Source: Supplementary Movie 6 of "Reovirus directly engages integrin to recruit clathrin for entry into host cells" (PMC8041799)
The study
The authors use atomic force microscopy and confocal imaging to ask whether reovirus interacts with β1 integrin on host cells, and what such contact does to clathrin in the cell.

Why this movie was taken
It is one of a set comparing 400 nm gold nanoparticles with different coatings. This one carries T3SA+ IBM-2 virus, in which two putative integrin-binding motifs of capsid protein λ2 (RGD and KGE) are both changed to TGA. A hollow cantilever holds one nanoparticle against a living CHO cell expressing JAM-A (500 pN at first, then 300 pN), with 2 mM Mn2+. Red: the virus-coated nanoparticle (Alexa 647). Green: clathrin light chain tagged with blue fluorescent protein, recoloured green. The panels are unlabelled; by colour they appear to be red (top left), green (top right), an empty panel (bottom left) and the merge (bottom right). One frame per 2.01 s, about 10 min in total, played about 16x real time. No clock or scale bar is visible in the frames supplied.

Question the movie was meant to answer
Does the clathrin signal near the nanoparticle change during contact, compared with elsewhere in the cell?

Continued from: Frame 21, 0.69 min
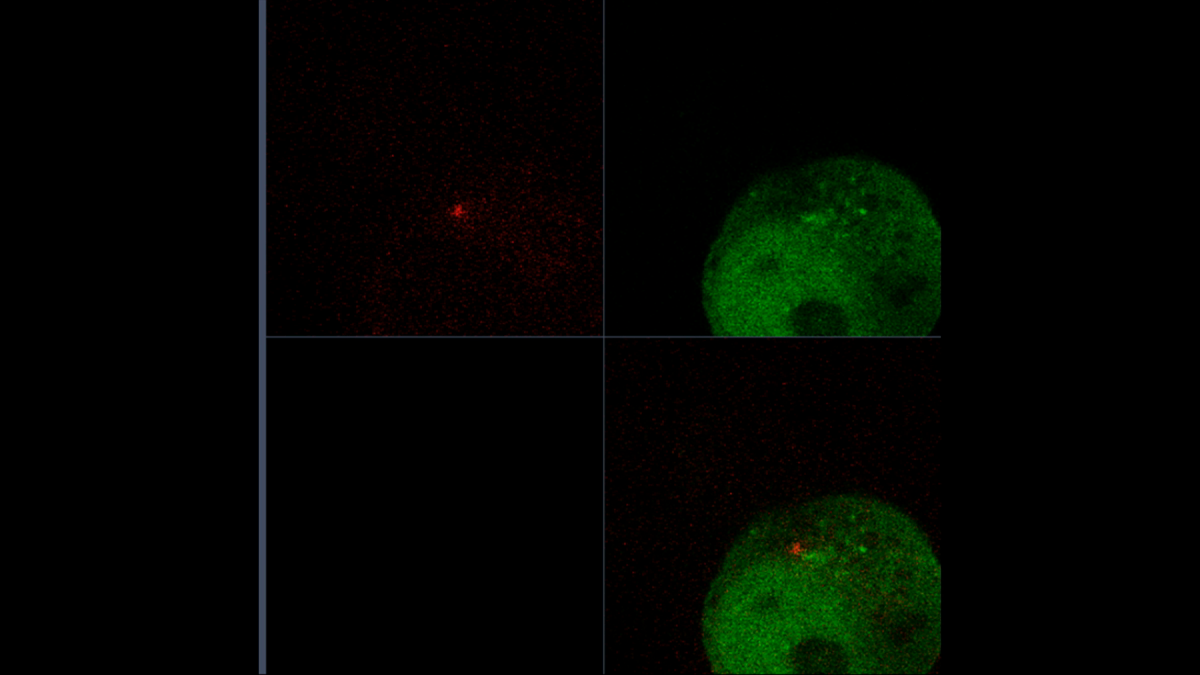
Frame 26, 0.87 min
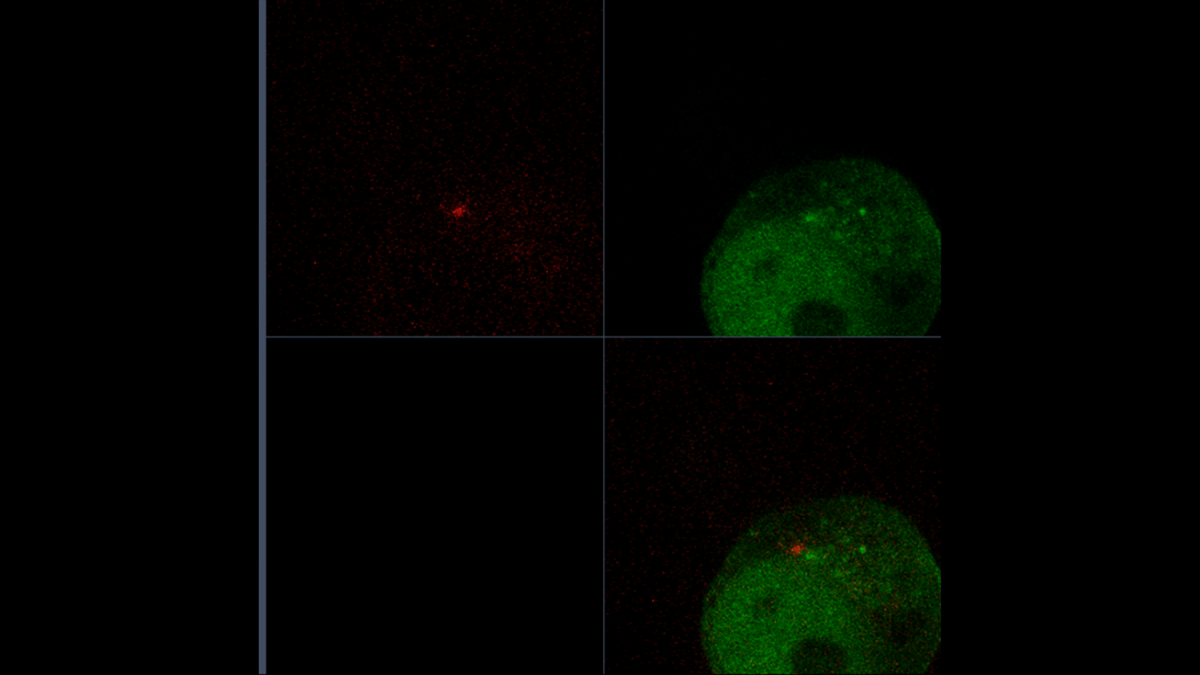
The wounded cell's leak tapers off. The medium returns nearly to its dark level, but thin cytoplasm at the flank and around the paired vacuoles still dims faster than the nucleus. Since the rupture, the flank has lost about two thirds of its light chain relative to the nucleus. In other mammalian cells, wounds usually reseal within 10-45 seconds (PMC6802926), so the membrane could be closing, although a nearly emptied cytosol would also stop feeding the cloud.

The cell builds no clathrin focus at the mutant virus-coated particle after about 52 seconds. The Alexa 647 spot stays beside the nucleus, which does not prove σ1 attachment to JAM-A or sialic acid, because the cantilever alone could hold it there.

The nearest juxtanuclear patch flickers between tight and diffuse without extending under the particle, and the compact spot persists. Several puncta toward the cell edge fade, having probably left focus, bleached or moved rather than delivered clathrin to the contact.

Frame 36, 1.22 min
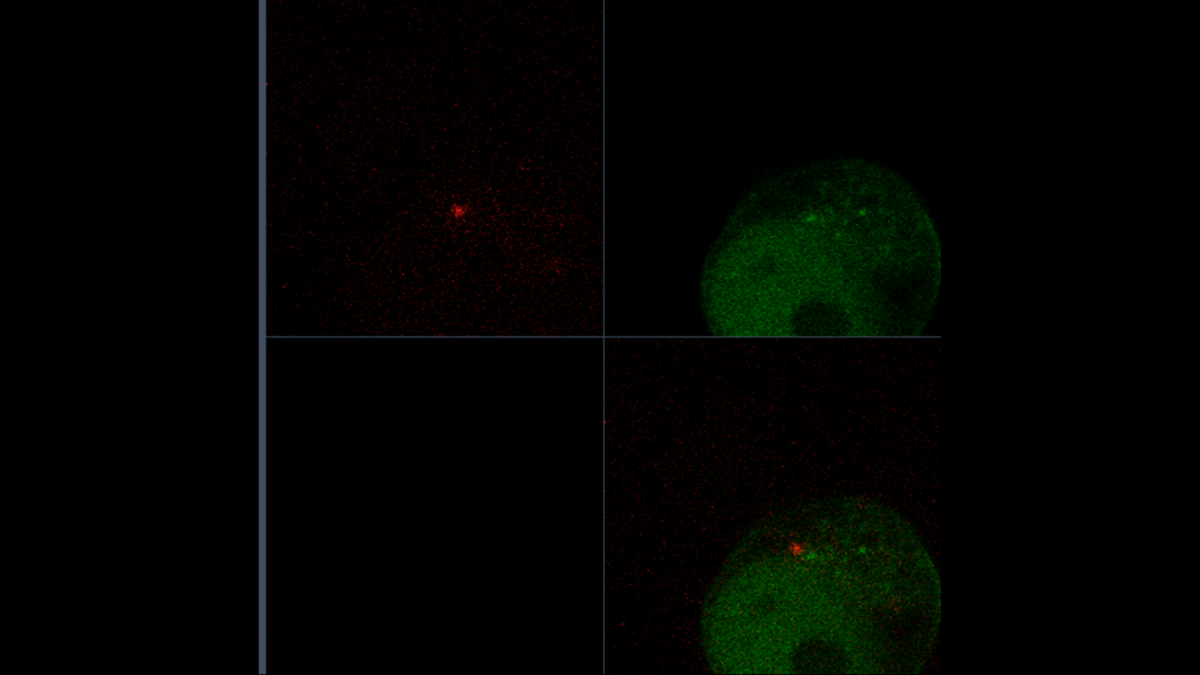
The cell now shows what its clathrin looks like without much cytosol: a thin rim at the plasma membrane, the juxtanuclear patch, the compact spot and scattered puncta stand out over darkened cytoplasm. The rim is probably coated pits and other light chain held at the membrane. Cytoplasm at the flank and around the vacuoles still dims faster than the nucleus, so some soluble protein may still be escaping on top of bleaching.

The particle gathers no clathrin after about 73 seconds of recording. The Alexa 647 spot keeps its place and strength, yet light chain beside it only fades. An intact cell should have had time to assemble a coat, but this one lost much of its soluble clathrin at the rupture, so a slow coat and a disabled cell cannot be told apart.

The nearest patch flickers in shape without advancing toward the particle. A punctum deeper in the cytoplasm brightens briefly and is then lost, more like an endosome crossing focus than recruitment.

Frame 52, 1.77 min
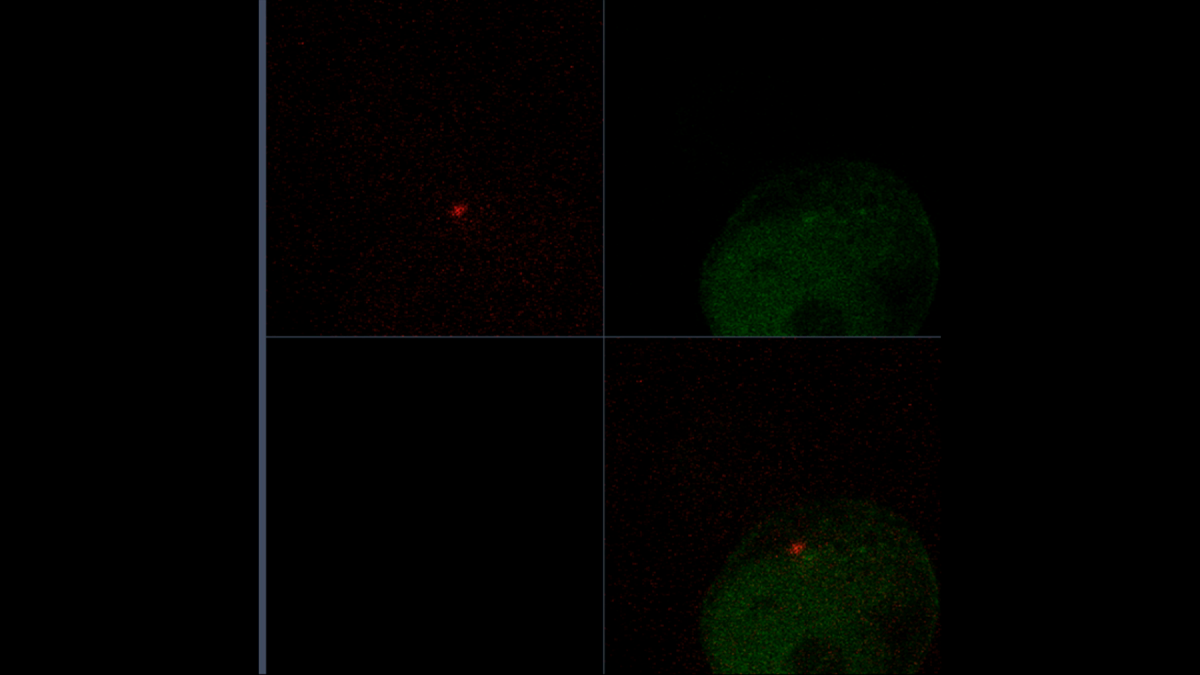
The cell still gathers no clathrin at the mutant virus-coated particle after about 106 seconds of recording, and light chain beside the Alexa 647 spot only fades. In the wild-type movie of this set, signal at the particle grows from about 40 seconds on, against a fading cell. No such rise occurs here, but this cell has already spilled much of its cytosol, so the comparison is not like with like.

Nucleus, flank and vacuolar cytoplasm now dim at nearly the same rate. Net escape of light chain has therefore probably stopped and bleaching dominates. Had the wound stayed wide open, the nuclear pool should have drained through its pores and faded faster than the rest, so resealing is a reasonable guess.

The membrane-associated clathrin persists. The nearest juxtanuclear patch blurs and returns without extending under the particle, and the compact spot and the plasma-membrane rim stay above the cytosol while fading. Bleaching costs sensitivity as well, since a new coat would draw on a depleted and dim pool.

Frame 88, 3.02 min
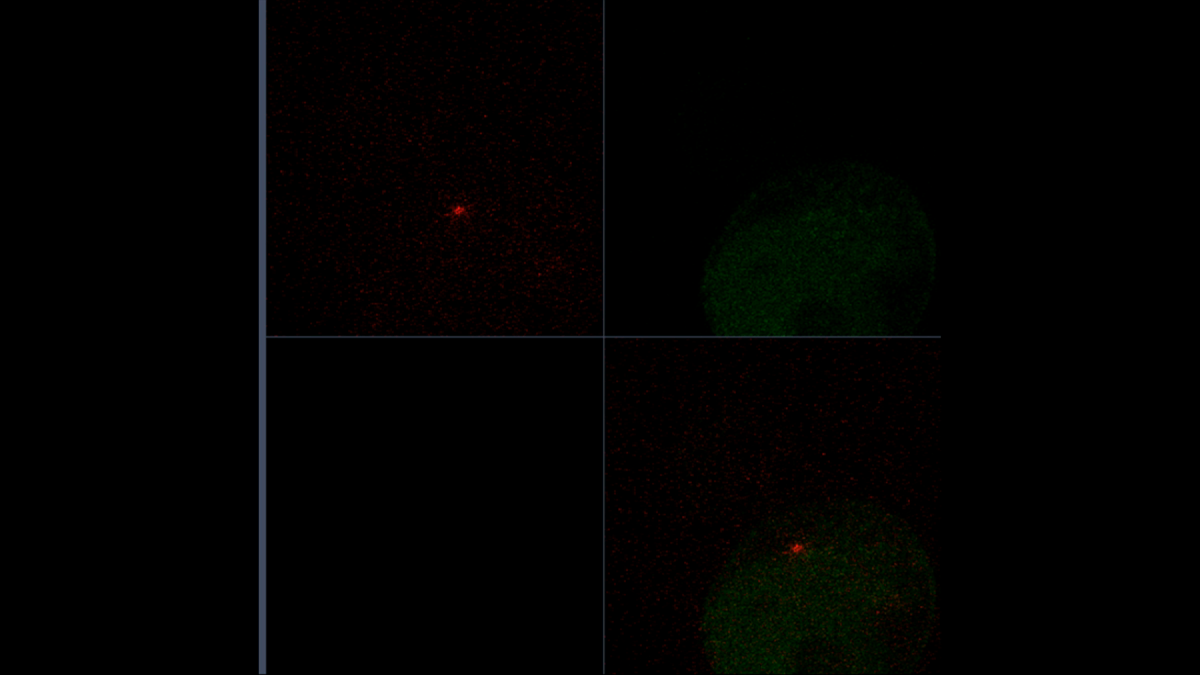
The cell still gathers no clathrin at the mutant virus-coated particle after about three minutes of recording. In other mammalian cells an ordinary coated pit lasts about a minute (PMC2731173), so an intact cell would have had several chances. This one ruptured in the first minute and keeps little soluble light chain in its cytoplasm, so its silence says less about λ2. The Alexa 647 spot keeps its place and a bright core.

Light chain dims steadily and at similar rates in nucleus and emptied flank, as bleaching would produce. The vesicular cytoplasm fades slightly less, as expected if more of its signal sits on membranes.

The nearest juxtanuclear patch tightens briefly near 2.4 min, then loosens, still without extending under the particle. It and the compact spot are faint but remain above the cytosol, so membrane-held clathrin survives both the leak and the bleaching. The flicker looks like a trans-Golgi or endosomal cluster moving through focus rather than recruitment. Small new coats could be missed at this brightness.

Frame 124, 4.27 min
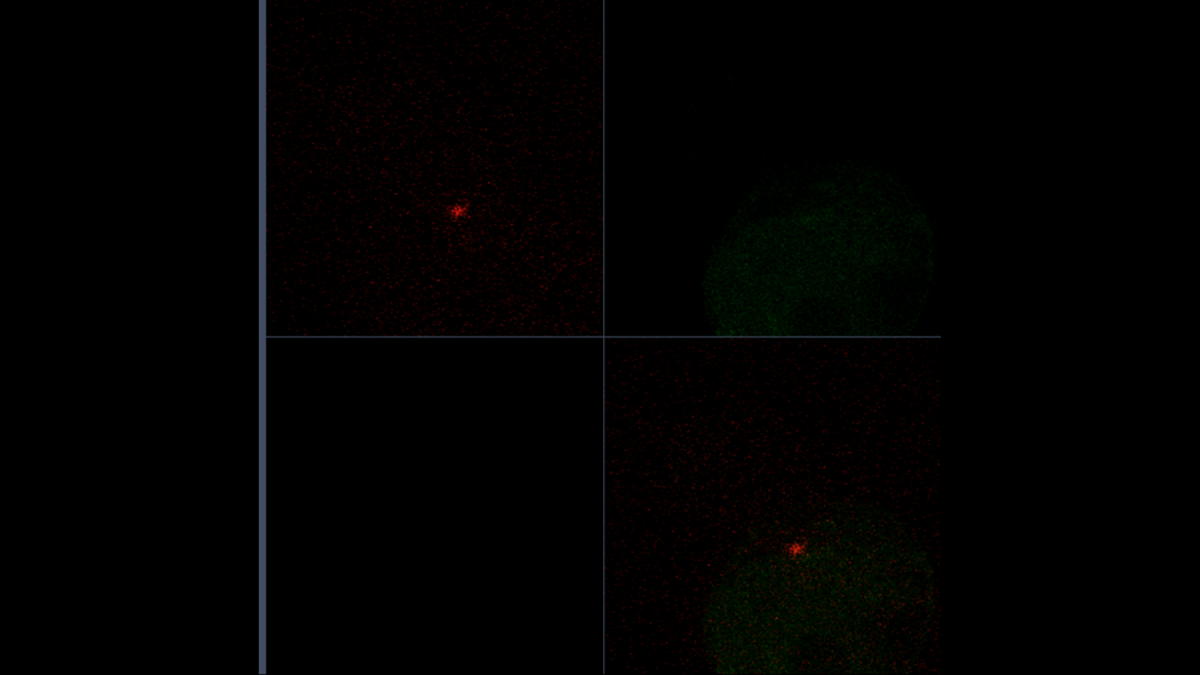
The cell still gathers no clathrin at the mutant virus-coated particle after about 4.3 minutes of recording. The Alexa 647 spot keeps its place and strength, while light chain around it fades into the general level of the juxtanuclear cytoplasm without forming a peak.

Nucleus and drained flank fade in step over this interval, and the cell margin, large nucleolus and vacuole-like gaps stay almost in place. The cell therefore does not collapse or visibly leak further. The leak earlier in the recording has either been sealed or has little left to release, leaving bleaching as the best explanation for the present fade.

Membrane-held clathrin still marks the rim and the juxtanuclear region. The nearest patch is hard to see from moment to moment, but persists across the interval beside the particle rather than under it. A faint speck there near 3.85 min does not last, so it is not evidence of recruitment. In a cell stripped of much of its cytosol, the absence of a delayed build-up is weak evidence about λ2.

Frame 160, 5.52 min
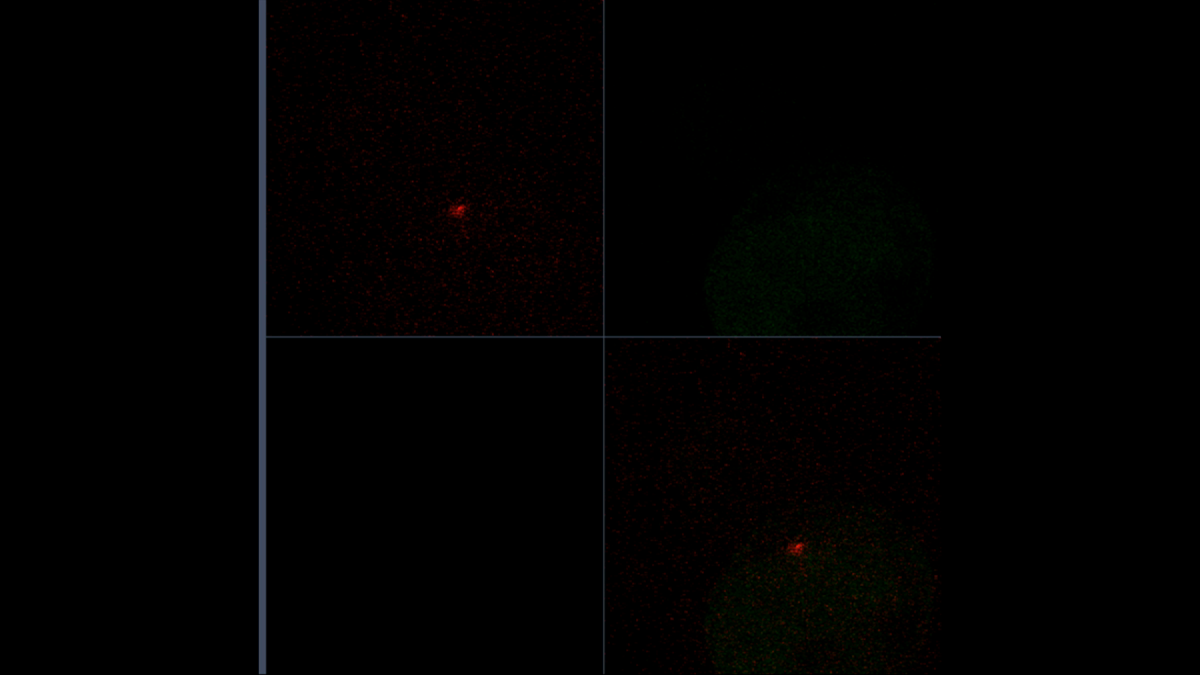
The cell still gathers no clathrin at the mutant virus-coated particle after about 5.5 minutes of recording. The Alexa 647 spot stays put at roughly the same brightness, so the cell has not visibly carried the particle inward; the cantilever would prevent that anyway.

That restraint qualifies the comparison with normal coat lifetimes. In other cells, flat clathrin plaques can last several minutes (PMC2731173), and a 400 nm held particle might favour such a lattice. None appears, but the earlier rupture left this cell short of cytosolic clathrin, so it is a poor test of whether one could form.

Light chain fades further, a little faster in nucleus and flank than in the juxtanuclear vesicular cytoplasm. That is expected if much of what remains there is on membranes. The nearest juxtanuclear patch is too faint to follow moment by moment but is still present. The margin beyond the vesicles draws in slightly, so the deflated cell may be slowly shrinking or rounding.

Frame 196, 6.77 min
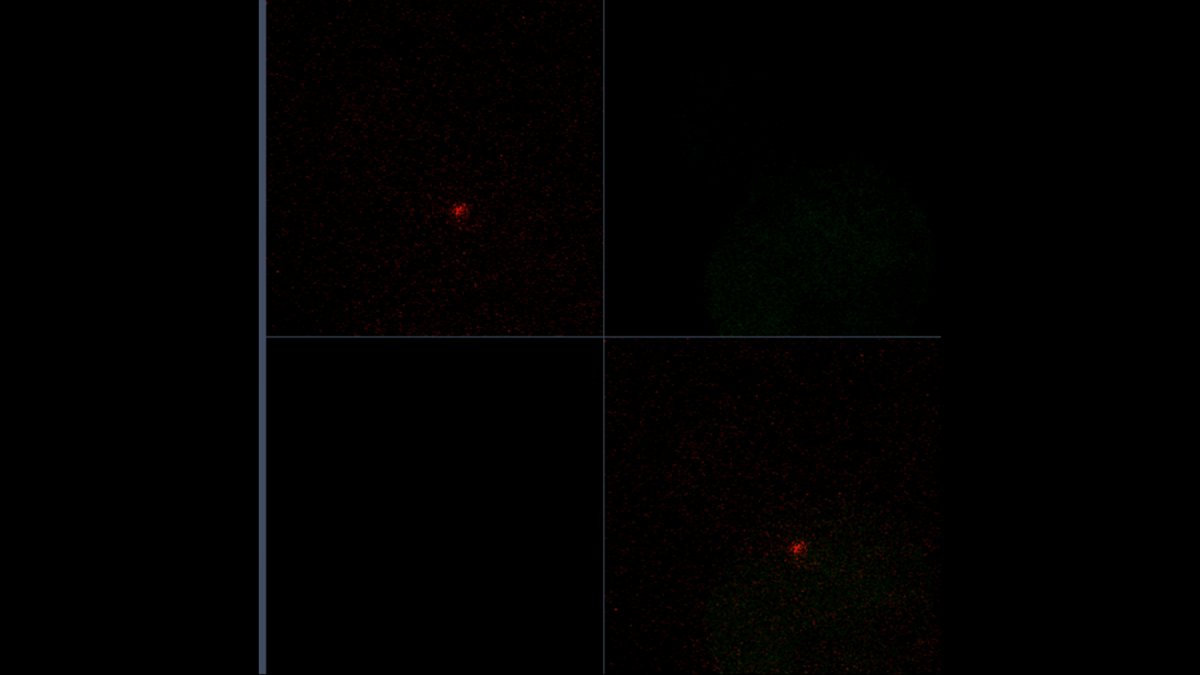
The cell still gathers no clathrin at the mutant virus-coated particle after about 6.8 minutes of recording. Light chain fades a little further without a sudden step or a local peak beside the particle, and the cell margin holds its shape. The rest of the cell no longer fades evenly: juxtanuclear vesicular cytoplasm keeps its signal slightly better than the nucleus. What remains there is probably light chain on trans-Golgi and endosomal membranes, with some contribution from autofluorescent organelles possible.

The Alexa 647 spot stays in place, and its slightly looser outline at the end is within its usual flicker. It sheds no visible puncta into the cytoplasm, so there is no sign that the cell strips labelled virions from the particle and carries them inward, though single virions could be lost in this noise. With so little light chain left, in a cell that ruptured earlier, this interval adds almost nothing about whether λ2 is needed.

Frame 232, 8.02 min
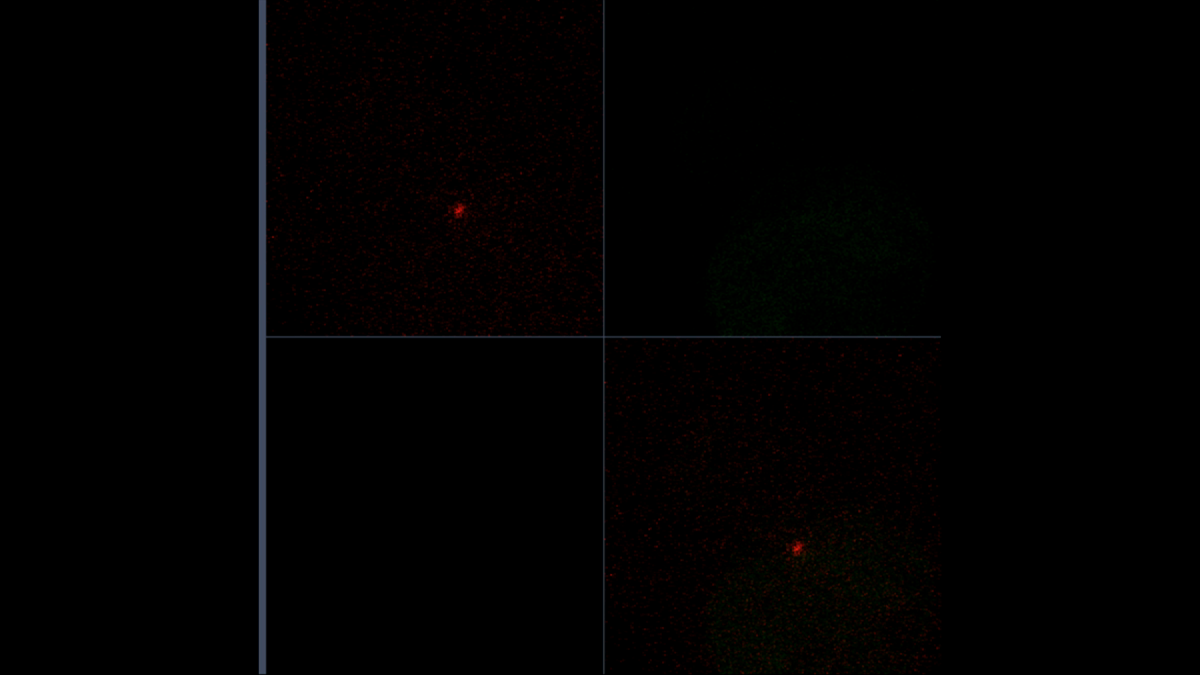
The cell still shows no clathrin gathering at the mutant virus-coated particle after about eight minutes of recording. Light chain dims more in the nucleus than in the juxtanuclear vesicular cytoplasm, where the nearest patch and its neighbours still stand out faintly when the interval is taken as a whole. The particle's surroundings follow that vesicular cytoplasm and form no peak of their own. A membrane-bound or bleaching-resistant fraction is therefore outlasting the soluble pool. The cell margin keeps its position, so the deflated cell neither reswells nor spreads.

The Alexa 647 spot stays in place, and its small changes in shape are no larger than its usual flicker. Its stability shows that the particle remains held and near focus, but does not test clathrin sensitivity, because the blue fluorescent protein bleaches independently. With light chain barely above background, a modest late coat could go unseen.

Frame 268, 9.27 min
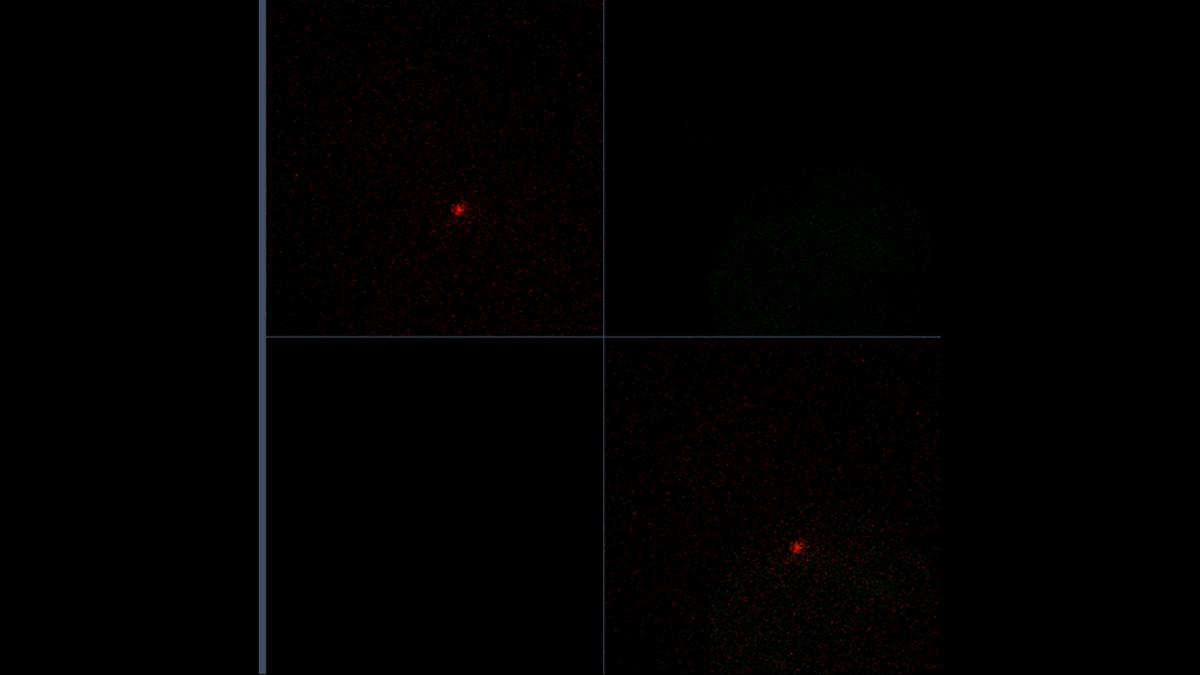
The cell still shows no clathrin gathering at the mutant virus-coated particle after about 9.3 minutes of recording. Light chain sinks slightly further, with no peak at the Alexa 647 spot, which holds its place and brightness. The juxtanuclear vesicular cytoplasm has faded so much less than the nucleus that the two now look about equally bright.

The lack of a response is what a particle tethered by σ1 without λ2 motifs might give, because β1 integrin, bound by λ2, is needed for reovirus endocytosis into some cell types (PMC11898697). The wild-type particle in this set does gather clathrin, roughly doubling local signal over its surroundings within about two and a half minutes. Yet this cell ruptured about half a minute into the recording, before the wild-type gain became clear, and then lost much of its soluble clathrin. This one recording therefore cannot separate a missing λ2 signal from a cell no longer able to respond, and it does not show that σ1 was bound.

